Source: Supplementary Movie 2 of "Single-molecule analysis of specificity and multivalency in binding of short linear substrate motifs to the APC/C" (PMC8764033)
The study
The authors tether purified budding yeast proteins to passivated glass through antibodies and use TIRF microscopy to watch single fluorescent ligands bind and leave. The APC/C is a ubiquitin ligase; its activator Cdh1 recognises short substrate motifs such as the D box. There are no cells in the movie.

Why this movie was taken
It is part of setting up the assay. The surface carries the GFP-tagged WD40 domain of yeast Cdh1 (GFP is not the signal shown). The solution contains a Cy5-labelled peptide of the D box from the substrate Hsl1, with key D-box residues mutated; a companion movie uses the unmutated peptide. Bright spots report Cy5 fluorescence at the glass surface. Single greyscale panel, 300 x 300 pixels, 100 frames at 100 ms intervals, about 10 s in all, played in real time at 10 frames per second. No clock or scale bar is printed in the frames shown.

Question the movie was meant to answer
How does the mutant D-box peptide behave on a surface carrying Cdh1, in number of spots and how long they last?

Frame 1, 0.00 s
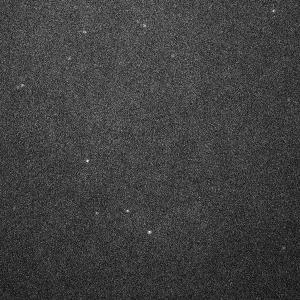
Cdh1 is the activator that brings substrates to the APC/C, the ubiquitin ligase that marks mitotic proteins such as Hsl1 for destruction. Its WD40 domain folds into a propeller with a groove on its side that takes the D box, a short motif anchored chiefly by an arginine and a leucine. In the complete APC/C, the Apc10 subunit helps hold the D box; here the WD40 domain works alone, tethered to glass, so any specific binding must come from the Cdh1 groove. The Cy5 peptide diffuses too fast to form a spot while free and becomes one only when it is held at the surface for a good part of a 100 ms exposure. Mutating key D-box residues should remove the main contacts, so this movie tests how much sticking remains without proper recognition.

At the start, the surface holds few peptides: about ten spots, some faint, scattered over an otherwise empty field, with a diffuse haze probably coming partly from free peptide. Since GFP is not shown, I cannot tell whether these peptides sit on Cdh1 or on bare glass. The fainter ones may have been bound for only part of the exposure. One frame gives occupancy, not lifetime; whether they stay or leave comes next.

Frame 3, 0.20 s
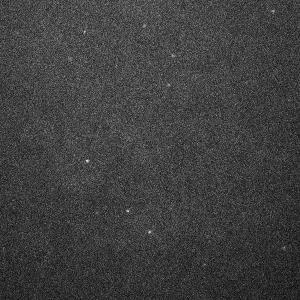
The mutant peptides now fall into two groups: a majority that keep their hold on the surface, and a few that come and go. Most of those present at the start are still at the same sites after 200 ms, far longer than a free peptide would linger. One dims and recovers at its site, more likely dye or imaging noise than release and rebinding. The smeared signal at one edge of the field, perhaps two neighbouring peptides or one that moved during the exposure, is gone within 100 ms. That fits a weak contact letting go, though bleaching would look the same. Below the uppermost central pair, a signal near the noise at 0.00 s grows over the next two frames, either a peptide landing or a dim dye already there brightening. One more peptide may just have arrived near the lower edge, so occupancy barely changes.

Several faint spots also persist, which weakens my suggestion that they were only partial-exposure visits; dim illumination is as likely. The stable holders are probably stuck to glass or antibody, but residual Cdh1 binding remains possible.

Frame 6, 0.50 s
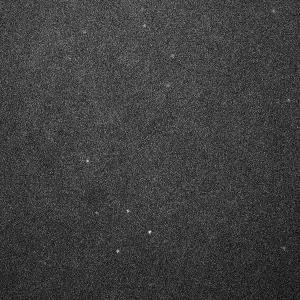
The mutant peptides keep the same low, nearly steady occupancy: most holders stay put while brief visitors turn over around them. About nine that were bound at 0.20 s are still at their sites, and most have now held for half a second. A groove stripped of its main contacts should let go quickly, so this persistence strengthens the case that they are stuck nonspecifically, though that remains a guess.

Against them, one peptide lands mid-field, stays for two frames and is gone by 0.50 s, a visit of roughly 200 ms. Another lands below the central holders, faint at 0.40 s and clear now, as expected if it bound partway through an exposure. A faint peptide near the lower edge is lost after 0.20 s, by release or bleaching. Several weak sites dim and recover without moving, which again suits dye or imaging noise better than repeated rebinding. The short visits could be weak Cdh1 contacts or brief encounters with the glass.

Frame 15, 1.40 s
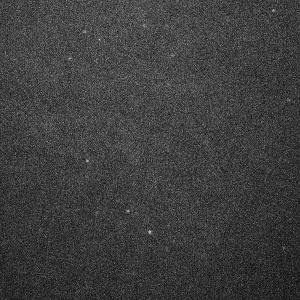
The mutant peptide mostly makes brief contacts with the surface, while the long-lived molecules keep their places. The arrival below the central holders, clear at 0.50 s, is gone 100 ms later, so its visit lasted about 200 ms. About five more peptides land at separate sites over the next 0.8 s, each held for only one or two exposures. Two dimmer signals, near the left edge and at lower right, seem to last about 400 ms or more from 1.00 s, so not every contact is this short, but both are close to the noise.

About nine sites occupied at 0.50 s still carry signal at 1.40 s, so Cy5 seldom bleaches on this timescale. The short visits therefore probably end by release, not bleaching as I had allowed earlier, although dye blinking could mimic some. Fast release is expected without the main D-box contacts, but bare glass could produce it too.

One upper-central site fades around 1.1 s, returns at 1.20 s and is weak again at 1.40 s. Blinking of a stuck dye seems likeliest, though repeated weak binding at one site could look similar. Overall occupancy stays low, with no build-up of bound peptide.

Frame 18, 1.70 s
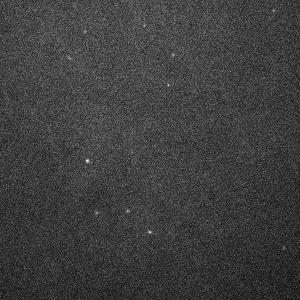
The mutant peptide still fails to gain a lasting hold: two brief contacts end within this interval, and bound peptide does not build up. The small spot near the upper-left holders at 1.40 s is gone by 1.50 s. Another peptide appears beside a nearby holder at 1.50 s and is absent by 1.60 s. Each lasts about one exposure, so if these are real bindings, release probably takes 100 ms or less, and still shorter contacts would be missed.

About ten sites keep signal throughout, some only weakly. The mid-left holder dims at 1.60 s and is bright again at 1.70 s without moving, as expected if one stuck dye fluctuates.

An upper-central site, probably the one I noted earlier, is faint at 1.50 s, not evident at 1.60 s and distinct at 1.70 s. Recurrence at one place argues against unrelated landings. Blinking remains likeliest, but successive peptides sampling one tethered Cdh1 could do the same, and without the GFP image I cannot separate them.

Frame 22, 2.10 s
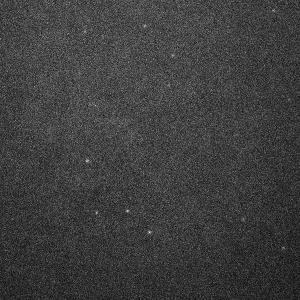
The mutant peptide again makes a contact too short to build up on the surface, while about ten stable holders account for most of the signal. One peptide lands beside the topmost central holder at 1.90 s, as bright as many holders, and is gone by 2.00 s. Its brightness suggests it was held for much of that exposure before letting go, as expected for a weak contact with either Cdh1 or glass. Up to three faint signals appear at new sites at 2.10 s; they may be arrivals caught partway through an exposure, but they are near the noise.

The holders stay in place. One lower-left holder dims to roughly half at 1.80 and 2.00 s but stays lit, and is clear at 1.90 and 2.10 s. The upper-central sites, including the intermittent one, carry signal throughout, some weakly. That favours fluctuating stuck dyes over repeated rebinding. The lower of the upper-left holders weakens by 2.00 s and is not evident at 2.10 s; release, bleaching or another dim spell could explain it.

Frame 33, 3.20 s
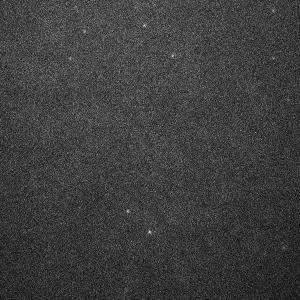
Two long-lived holders now lose their signal, the first abrupt losses among the stable molecules, while the mutant peptide still makes only brief new contacts. The mid-left holder, one of the brightest, is lit at full strength through 3.10 s and gone by 3.20 s. An all-or-none loss fits one Cy5 molecule bleaching, blinking or leaving, and these frames cannot say which. The dimmer lower-left holder is lit through 2.70 s and goes dark just as suddenly at 2.80 s, staying dark; it may be in a long dark state and could return.

The lower upper-left holder, missing at 2.10 s, is back 100 ms later at the same site. That rules against permanent bleaching there and favours a dim spell, though a new binding at that place remains possible. The intermittent upper-central site brightens at 3.00 s and is dark at 3.20 s.

The faint candidates at 2.10 s are gone by 2.30 s. One bright peptide right of the lower holders appears for a single exposure at 2.40 s, and a weak signal on the right only at 2.50 s. One new peptide at upper right arrives at 3.10 s and is still held at 3.20 s. With so few arrivals, bound peptide still does not accumulate.

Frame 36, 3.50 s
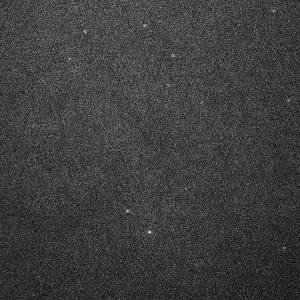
The mutant peptide still gains no lasting foothold: signals appear and fade within a few exposures while most stable holders keep their places. Below the two uppermost central holders, the intermittent site, dark at 3.20 s, becomes bright at 3.30 and 3.40 s and is still lit, more weakly, at 3.50 s. Another spell of at least 300 ms there would fit either a blinking stuck dye or repeated weak sampling of one Cdh1.

A mid-left signal is clear only at 3.30 s. It lies beside the place where the mid-left holder vanished, not on it, so it is probably a separate peptide making a one-exposure visit; the holder itself stays dark.

Of two upper-right peptides, the lower, present since 3.10 s, weakens at 3.30 s and is not evident from 3.40 s. Its visit of about 300 ms ended by release, bleaching or a dark spell; the one nearer the corner stays. The lower-left holder has not recovered, so bound peptide remains scarce.

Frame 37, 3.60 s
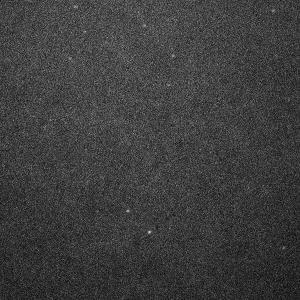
One fixed site on the surface relights while others fade, so occupancy stays about level. A signal appears near the top edge, above the upper-left holders, where nothing was evident at 3.50 s. It is about as bright as several holders, but the same spot also lit for one exposure at 2.20 s. A fluctuating stuck dye is therefore likelier than a fresh landing, although two visits to one tethered Cdh1 could look the same. A signal near the right edge fades to at most a trace, by release, bleaching or a dim spell.

Nine other sites keep their signal, including the two bright lower holders and the weak site below the uppermost central pair. A trace also shows at the place of the lower-left holder that went dark at 2.80 s. Brightness shifts slightly without movement, which adds nothing against stuck dyes. A very faint signal to the right of the weak central site, and another above the lower holders, are no longer evident, but both were too close to the noise to count as departures.

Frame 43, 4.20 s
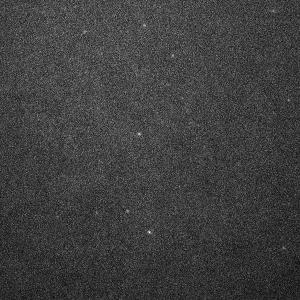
The mutant peptide continues its brief sampling of the surface, while several apparent losses prove to be dark spells. The top-edge signal of 3.60 s is still lit at 3.70 s and dark from 3.80 s; having lit at this spot before, it behaves more like a flickering fixed site than a visitor. Single-exposure visits occur near the centre at 3.80 s, near the upper-left holders at 3.90 s, and at a bright mid-field site at 4.20 s, whose lifetime is not yet known.

The right-edge signal returns at the same site, so its fading at 3.60 s was probably a dim spell. The lower-left holder is back from 3.90 s, after about a second almost entirely dark, at exactly its former place. That excludes bleaching as the cause of its loss and favours a blinking stuck dye, though one Cdh1 capturing another peptide is possible. The site below the uppermost central pair brightens, goes dark at 4.00 s, returns weakly and fades again; blinking or repeated Cdh1 sampling remain possible. The lower upper-left holder is at most a trace from 3.80 s, so gains and losses roughly balance.

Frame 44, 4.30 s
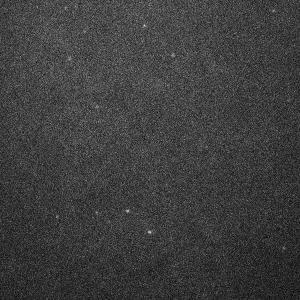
The mutant peptide loses another contact almost at once: the bright mid-field arrival of 4.20 s leaves no signal 100 ms later. It was as bright as the best holders, so it was probably bound for most of one exposure and then let go. Blinking or bleaching could end a single event the same way, but quick release is what a D box without its main Cdh1 contacts should show, and a passing contact with glass would look similar.

Two weak signals appear below the topmost upper-left holder. The upper lies exactly where the lower upper-left holder was, so that molecule has probably returned from a dim spell. The other, farther down, is new and may be a peptide caught partway through the exposure. Two weak signals also sit close together near the top edge, one at a new place and a fainter one at the site that flickered earlier.

The other holders stay in place. Of the two faint lower-left signals, the outer is a recent arrival that has brightened since about 4.10 s; the right-edge one is dimmer, within its usual fluctuation. Bound peptide remains scarce.

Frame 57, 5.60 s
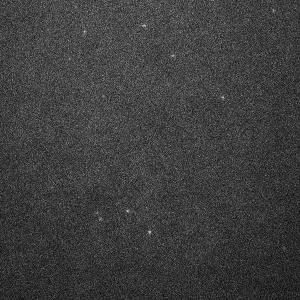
The mutant peptide mostly lets go after brief contacts, and bound peptide does not accumulate over these 1.3 s. By 4.50 s, three weak signals from 4.30 s have gone: the lower one below the upper-left holders, the new top-edge one and the leftmost lower one, held about 400 ms. A bright peptide lands left of centre for one exposure at 4.80 s. A dim one, below and left of the upper-left holders, holds from about 4.30 to 5.10 s, roughly 800 ms, so occasional contacts last well beyond a few exposures. Two peptides are newly evident at 5.60 s, one in the right half and one beside the faint lower-left holder, with lifetimes unknown.

The flickering top-edge site of 3.60 s is lit again, almost without break from 4.80 s and dim at 5.60 s. Repeated lighting in one place suggests an immobile dye, not separate landings.

The lower upper-left holder stays at its site, fading by 5.60 s. The site below the uppermost central pair is lit from 4.50 to 5.30 s apart from one dark exposure at 4.80 s, then dark at 5.40 and 5.50 s and at most a trace at 5.60 s. This longer spell, plus its recurrence, fits a blinking stuck dye better than weak sampling of one Cdh1, though residual binding is not excluded.

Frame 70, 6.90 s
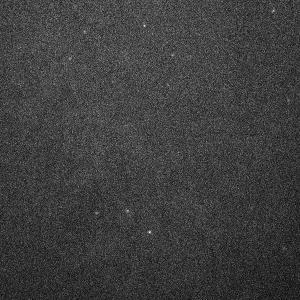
The mutant peptide keeps sampling the surface without building up there, and the molecules that dim and recover look increasingly like stuck, fluctuating dyes. Of the two newcomers at 5.60 s, the one in the right half lasts about 200 ms and is gone by 5.80 s; a signal at 6.00 s lies close by but slightly offset, so it is probably a separate landing. The one beside the lower-left holder carries signal through 5.90 s, a visit of about 400 ms, and is gone by 6.00 s. Further brief contacts appear against the bright lowest holder at 6.00 s and at upper right at 6.70 s, each absent from the next view.

The lower-left holder is dark at 5.90 and 6.00 s, clear at 6.20 s, weak at 6.70 s and back at 6.90 s. The flickering top-edge site stays lit until 6.10 s and then goes dark, apart from faint traces. The site below the uppermost central pair relights from 6.00 s, is clearest at 6.30 s, then fades. The right-edge site also flickers. Recurrence at fixed places favours blinking, though repeated weak Cdh1 contacts are not excluded. The two bright lower holders persist throughout, so immobilised Cy5 can outlast these visits many times over.

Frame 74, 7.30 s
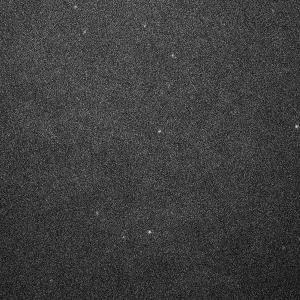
The mutant peptide turns over faster here than before, with several new contacts while some older signals are lost, so occupancy stays low. One arrival outlasts the usual visit: a peptide at the right edge, below the flickering site, appears at 7.10 s and is still held, and brighter, at 7.30 s. Its steady position suggests one sustained contact, by sticking or a slower Cdh1 interaction. The signal near the top edge, clear from 7.10 to 7.30 s, is the fixed site that has lit repeatedly before, so it is probably a dye coming back on.

Others are brief: a peptide at upper left shows only at 7.00 s, one at lower left only from 7.20 s, and a bright mid-field one has just landed at 7.30 s.

The upper of the two bright lower holders goes dark between 6.90 and 7.00 s and has not recovered; bleaching, blinking or release would look alike. A weak signal at 7.20 s is slightly offset from it, so probably a separate visit. The flickering right-edge site is last clear at 6.90 s. The lower upper-left holder is at most a trace from 7.10 s, and the upper-right corner one dims. The lowest holder persists.

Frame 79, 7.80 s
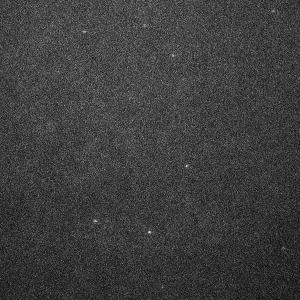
The mutant peptide still does not build up on the surface, but its visits now span a wider range of lifetimes. The right-edge arrival of 7.10 s weakens at 7.40 s and is gone by 7.50 s, after about 400 ms, as expected if it let go partway through an exposure. This argues against lasting sticking. The fixed top-edge site only dims at 7.40 s, lingers weakly to about 7.70 s and is dark at 7.80 s. The bright mid-field arrival of 7.30 s is gone within 100 ms, and a peptide near the bottom edge, bright at 7.70 s, is already fading at 7.80 s.

Two newcomers hold longer. One lands just below the lower-left holder at 7.40 s and remains at 7.80 s. Another, right of centre, is faint at 7.50 s and bright from 7.60 s, as expected if it bound partway through an exposure. Either could be a slower Cdh1 contact or adhesion to glass.

The site below the uppermost central pair relights from 7.40 to 7.60 s, and the upper-right corner holder recovers from its dim spell, again favouring blinking. The lower-left holder fades by 7.80 s, while the lowest holder persists.

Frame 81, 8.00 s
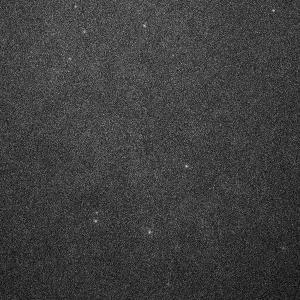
Two mutant peptides now show the longest bright new visits I have followed closely here, while the rest of the surface still gains little. The one just below the lower-left holder has been held for about 600 ms since 7.40 s, and the one right of centre for about 500 ms since 7.50 s, both without moving. These could come from the slow tail of a weak Cdh1 interaction, but contacts of this length are few, so occasional adhesion to glass or antibody is at least as likely.

The lower-left holder, faded at 7.80 s, shows a trace at 7.90 s and is clear again at 8.00 s, separate from its neighbour, so its loss was probably another dark spell. A signal also returns by 8.00 s at the lower upper-left holder's site, which again favours blinking. The lower of the uppermost central pair dims to about half from 7.90 s without going dark, while the intermittent site beneath it stays dark. The signal near the top edge at 8.00 s lies on the fixed site there and is probably the same dye relighting.

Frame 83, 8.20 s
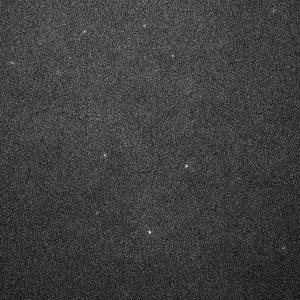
One of the two long visits now ends, so at least some mutant peptides that hold unusually well are not permanently stuck. The one below the lower-left holder is gone by 8.10 s, after roughly 700 ms. Because it disappears within one exposure, this could be release, bleaching or the start of a dark spell. The peptide right of centre stays bright and in place, now at about 700 ms. Slow release from Cdh1 or reversible adhesion to glass would both fit.

Short contacts continue: a peptide near the left edge lands by 8.10 s and is weaker at 8.20 s. A bright signal left of centre, faint at 8.10 s and clear at 8.20 s, lies well away from the long-dark mid-left holder, so it is a new landing. The fixed top-edge site goes dark again after a single lit exposure.

The lower-left and lower upper-left holders fade again, while the lower of the uppermost central pair recovers from its dim spell; the intermittent site below it is still dark. The lowest holder persists, and occupancy stays low.

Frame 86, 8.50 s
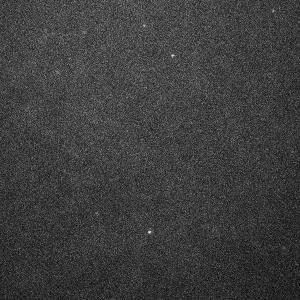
The second of the two long-held mutant peptides now lets go, so neither became permanently fixed. The one right of centre falls to a faint signal at 8.30 s and is gone by 8.40 s, as expected if it left partway through an exposure. Its visit lasted about 800 ms. Slow release from Cdh1 or reversible adhesion to glass still fit, and bleaching is not excluded.

The new peptide left of centre stays bright at 8.30 s, fades at 8.40 s and is gone by 8.50 s, a visit of about 200 to 300 ms. The left-edge peptide lasts through 8.40 s, roughly 400 ms, and another at the bottom edge is clear only at 8.40 s.

The lower-left holder brightens again at 8.30 and 8.40 s, while the upper-left holder dims without vanishing and the lower of the uppermost central pair brightens at 8.50 s, again favouring fluctuating dyes at fixed sites. The lowest holder persists. With losses outnumbering arrivals, occupancy falls slightly.

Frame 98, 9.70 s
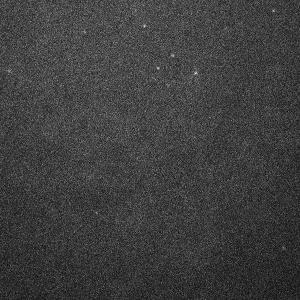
The brightest long-lived molecule finally goes dark, while mutant peptide occupancy stays low near the end of the movie. The lowest holder, followed since early on, is bright at 9.10 s, gone by 9.30 s and still absent at 9.70 s. One dye bleaching after about 9 s would fit, but release or a long dark spell would look the same.

Two peptides land near the uppermost central pair by 9.50 s and remain at 9.70 s, the brighter one dimming. A left-edge signal is present in every view from 9.10 s, perhaps a contact of about 600 ms or more. Others, including one beside the lower-left holder at 8.70 s, appear in one view only.

The intermittent site relights from 8.70 to 9.50 s, then fades to a trace, again suggesting a blinking stuck dye. Losing the main D-box contacts probably leaves mostly short, sparse contacts, but only the unmutated peptide can show how much binding is lost.

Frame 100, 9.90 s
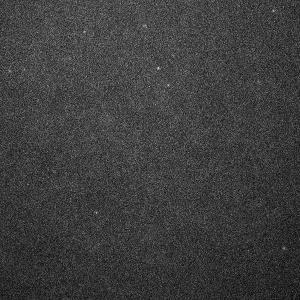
One of the last mutant-peptide visits ends here, while another is still in progress when recording stops. Of the two peptides that landed near the uppermost central pair, the one to the right is gone by 9.80 s, after about 300 to 400 ms. It vanishes within one exposure, as release would give, though bleaching or blinking is possible. The one to the left, present since 9.40 s, is still bright at the same place at 9.90 s, so it has held for about 600 ms or more.

The intermittent site, down to a trace at 9.70 s, is clear again at 9.80 and 9.90 s, and the lower-left holder stays lit, again favouring blinking dyes. The lower of the uppermost central pair dims at 9.90 s. The weak left-edge signal, present since 9.00 s, also persists, so that contact has lasted about 1 s without ending. The lowest holder stays dark.

Over about 10 s, bound peptide never built up: most new visits lasted one to a few exposures, and a few approached 1 s. A D box without its main Cdh1 contacts should behave this way, but nonspecific sticking would too. The unmutated peptide must show what recognition adds.

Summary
Cdh1 captures APC/C substrates through a WD40 groove that reads the D box. Here that domain sat alone on glass, and its Cy5 ligand was a D box with key residues mutated. Bound peptide stayed sparse and never accumulated: about twelve spots, some faint, at 0.00 s, about eight or nine at 9.90 s, and roughly eleven on average.

Two behaviours coexisted. Visitors mostly landed for 100 to 300 ms; the mid-field peptide of 4.20 s was gone 100 ms later. A few stayed longer, including two that landed at 7.40 and 7.50 s and left after roughly 700 to 800 ms. Two late arrivals, held about 600 ms and 1 s, were still bound when recording stopped. Long-lived molecules kept fixed places. Three bright ones disappeared by 3.20, 7.00 and 9.30 s, and a flickering one at the right edge was not seen clearly after about 7 s. Several dimmer ones went dark and returned. The repeated signals near the top edge, at 2.20, 3.60, 4.80 to 6.10, 7.10 and 8.00 s, all came from one such site, not from separate landings.

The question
The mutant peptide gives few spots, around eleven at any moment, and about four in five completed new visits last one to three exposures. The frames from 4.20 to 4.30 s and 7.30 to 7.40 s show short visits best; those from 7.40 to 8.40 s show the longest completed bright ones. The spots that persist for seconds were mostly present from 0.00 s and are probably immobile dye or stuck peptide, though I cannot prove it.

The companion movie of the unmutated peptide, taken at the same interval, gives the needed comparison. It holds about 70 spots per frame and well over a thousand new visits in 10 s, against about 50 to 70 here. Its visits are somewhat longer, averaging about 0.4 s against 0.2 s. The mutations therefore seem mainly to cost captures at the surface, including any too short to register in a 100 ms exposure. This comparison assumes similar Cdh1 density, peptide concentration and detection, which the movies do not report.

The movie answers the descriptive question clearly for spot number and only partly for lifetime, because contacts under 100 ms are missed and blinking distorts durations. It does not show whether any remaining contact involves Cdh1.

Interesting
1. Most spots present at the start do not behave like D-box binding. About four in five are still lit after 1 s, whereas only about a quarter of the starting spots are with the unmutated peptide. A handful are lit at the end in both movies, which suggests a similar background of stuck dye. No arrival that I followed to its end became a holder lasting many seconds. Moderately sure. Image the surface before adding peptide, then follow it for minutes.

2. Some sites go dark and relight at exactly the same place, such as the lower-left holder, dark from 2.80 s for about a second and back at 3.90 s. Cy5 is known to enter long-lived dark states (PMC9916991), so blinking is likeliest, but one Cdh1 repeatedly sampling peptide could look similar. Sure of the recurrence, less of the cause. Map the sites against GFP, and vary laser power and peptide concentration: dark times should shorten with concentration if peptides are rebinding.

3. Completed visits range from one exposure to about 800 ms, which could mean two kinds of contact, such as residual groove binding and adhesion to glass. Low confidence, since there are few long visits and one process also gives a spread. Collect many lifetimes with faster imaging, on surfaces with and without Cdh1, and with excess unlabelled D box.

